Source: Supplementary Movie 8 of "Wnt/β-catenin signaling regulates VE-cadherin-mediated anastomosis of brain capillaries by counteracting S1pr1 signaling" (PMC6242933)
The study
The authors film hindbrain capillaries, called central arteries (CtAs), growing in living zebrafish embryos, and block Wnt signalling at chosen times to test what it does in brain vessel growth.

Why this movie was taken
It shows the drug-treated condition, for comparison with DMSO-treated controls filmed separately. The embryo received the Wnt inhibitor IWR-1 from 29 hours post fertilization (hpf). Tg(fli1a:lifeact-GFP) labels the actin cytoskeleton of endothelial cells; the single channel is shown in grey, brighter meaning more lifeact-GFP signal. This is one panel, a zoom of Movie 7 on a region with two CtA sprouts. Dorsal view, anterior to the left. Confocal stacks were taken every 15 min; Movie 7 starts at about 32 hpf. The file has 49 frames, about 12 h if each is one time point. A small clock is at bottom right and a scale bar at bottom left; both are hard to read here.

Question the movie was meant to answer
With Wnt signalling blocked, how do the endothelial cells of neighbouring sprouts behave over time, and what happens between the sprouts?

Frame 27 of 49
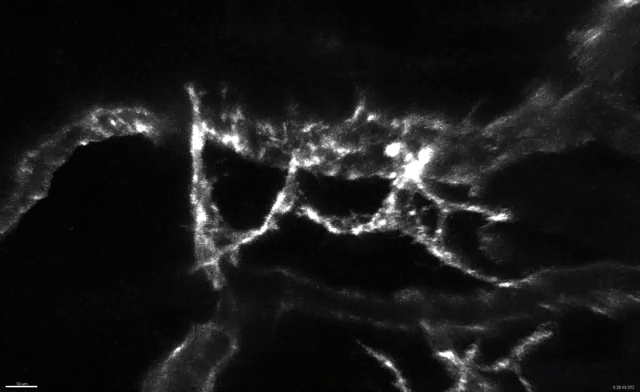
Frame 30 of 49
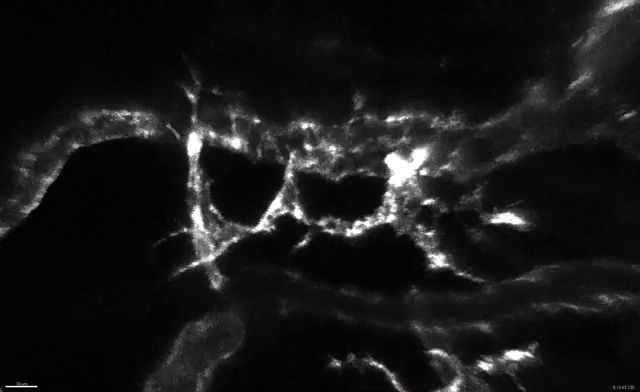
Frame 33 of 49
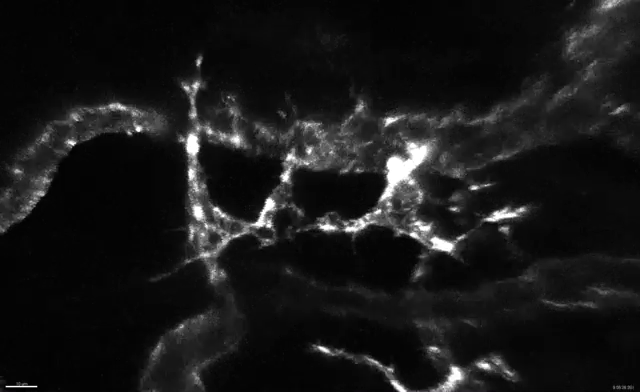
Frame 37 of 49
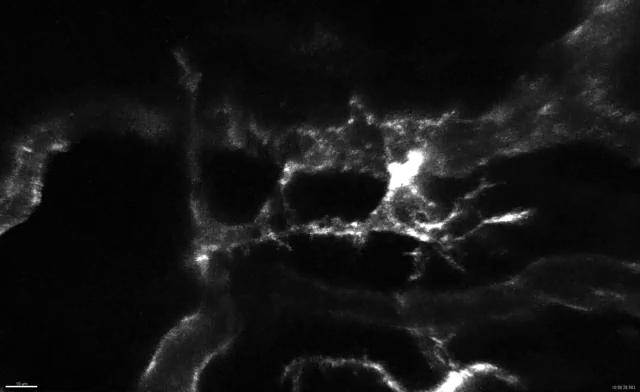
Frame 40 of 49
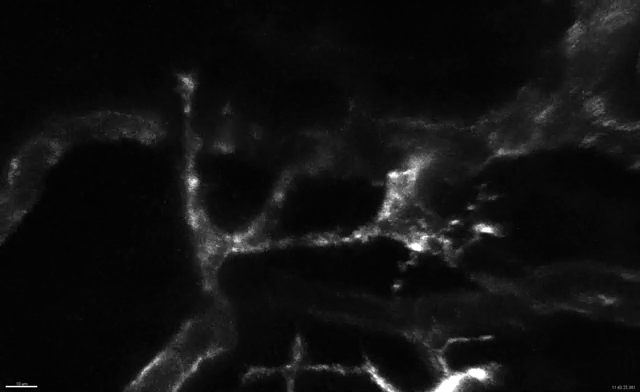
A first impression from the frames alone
The link may be replaced rather than re-joined: its anchorage moves from the middle stalk to a more medial site. Seen: the first link meets the posterior side of the middle stalk through a triangular join (28-29). A new filopodium appears just medial to this join (29-31), while the join thins into loops and the strand tapers almost to a gap (32). The rebuilt strand (33-36) runs straighter and more medially, meeting the strand between middle and anterior sprouts. By 39-40 it ends at a node shared with the anterior sprout. Inference: the posterior sprout may drop one contact and make a second, so the partner or junction changes. The notes treat this as one labile contact regained. Alternatively, one junction slides or zippers along the stalk. The two readings say different things about what Wnt loss does: unstable adhesion, or failure to retain the first contact.

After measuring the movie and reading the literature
A vessel link gains a second foothold
In one link of one Wnt-blocked zebrafish embryo, a thin bridge between two growing brain capillaries added a second foothold nearer the midline while its first grew faint, and a VE-cadherin mutant movie shows a similar added foothold; whether either foothold is a real cell junction was not tested.

Growing hindbrain capillaries must turn a first touch between tip cells into a stable junction before a lumen opens. The first reader proposed that, with Wnt blocked, one link is replaced by a contact nearer the midline. This is one link in one embryo, seen as a single actin channel in projection. The decisive tests (junction marker, single-cell membrane label, z-slices at 2-5 min) cannot be run here.

The pixels support much of the description. From frame 28 a filopodium grows from the posterior strand, medial to a bright triangular join, reaching the region of the middle-anterior strand by 32. Measured separately, the medial route was at background until 30-31, 17-22 at 32-33 and 35-42 in 34-37; the old lateral route fell from 106 to 25 at frame 32 and then read 22-31. The main route switches between 33 and 34.

Loss of the first contact is not established. A dim ridge at its site stands above both hole and outside in 33-37, the hole later fills, and the middle stalk is joined at 49. Against this, at frame 32 the old limb ends in a plateau without a ridge, so a brief break is possible. I favour addition with a surviving first limb (60%) over true replacement (25%). A change of partner is not seen.

Other movies give limited support. In 1 VE-cadherin mutant link (Movie 12) a medial contact is likewise added and becomes dominant by frame 31, but the lateral one does not fade. In 1 control double contact (Movie 9) the order is opposite: the medial strand came first and was kept, the lateral one was added and lost within two or three frames, and a lumen followed by 21. The dnTcf movie shows thinning and re-forming and the DMSO zoom simple joining. One event per condition gives no rates and no evidence that Wnt loss is the cause.

The paper partly covers this: it reports unstable contacts, continuous filopodia and multiple contact sites. Fig. 2e appears to include frames 30 and 39, on either side of the shift, without describing it. Fig. 3b shows several small rings in fixed IWR-1 embryos, and Supplementary Fig. 4b marks no such shift. VE-cadherin morphant vessels were known to touch and retract repeatedly, and new junctions can form ahead of old ones at finer scale. What remains is the order of events in one link: a new case of a known kind. Whether adhesion-poor sprouts fail to favour their first contact could be tested by scoring many double contacts in control and treated embryos.

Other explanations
1) True replacement: the first contact breaks near frame 32 and a separate one forms (about 25%). For: independent filopodium; fourfold fall of the old join; ridgeless plateau at 32. Against: a dim ridge is present at the old site in 33-37; middle stalk joined to 49. A break followed by a remnant or re-touch would look the same. 2) One junction sliding or zippering (about 10%). For: later filling of the hole. Against: two limbs enclose a hole in 33-38. 3) Projection, focus or compression artefact (about 5%). For: smear at frame 32, depth change after 37. Against: filopodium and strand followed over eight frames of steady brightness. The simple reading of one contact lost and regained at the same place is unlikely, as the main route returns along a different path.

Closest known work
Nearest: PMC6242933 (source, opened): multiple, unstable filopodial contacts in this same embryo. Left as new: only the order within one link, medial contact added while the first is still strong, main route then switching. PMC2685470 (opened, passages): VE-cadherin morphant trunk vessels whose filopodia 'touch and retract several times before establishing a connection', with activity persisting afterwards; same class, but detachment rather than overlapping contacts, and in trunk. PMC6119192 (opened, passages): junction-based lamellipodia, a new junction ahead of an existing one, without its dissolution; similar order, but within one junctional ring and at finer scale. PMC8380458 (opened, passages): rasip1 mutants, detached or ectopic junctions. PMC8977097 (opened, passages): cites retraction of nascent connections; less close.

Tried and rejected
Dropped: my earlier claim that the control Movie 9 shows the same hand-over; measured, it keeps the earlier contact and loses the later one. Dropped: that Movie 12 repeats the fading of the first contact; its lateral route does not fall. Limited: hole positions were set by eye, and in Movie 12 from frame 31 the chosen centre is itself bright (36-94), so those values show a bright medial route but separate the limbs poorly. A single bottleneck over all routes could not tell the limbs apart. Template matching of Movie 8 to Movie 7 (0.47-0.63) was no better than to Movie 12 at early frames and had no matched control, so the mismatch is a visual note only. Link height is confounded by drift after 37. Peak scans were noisy.

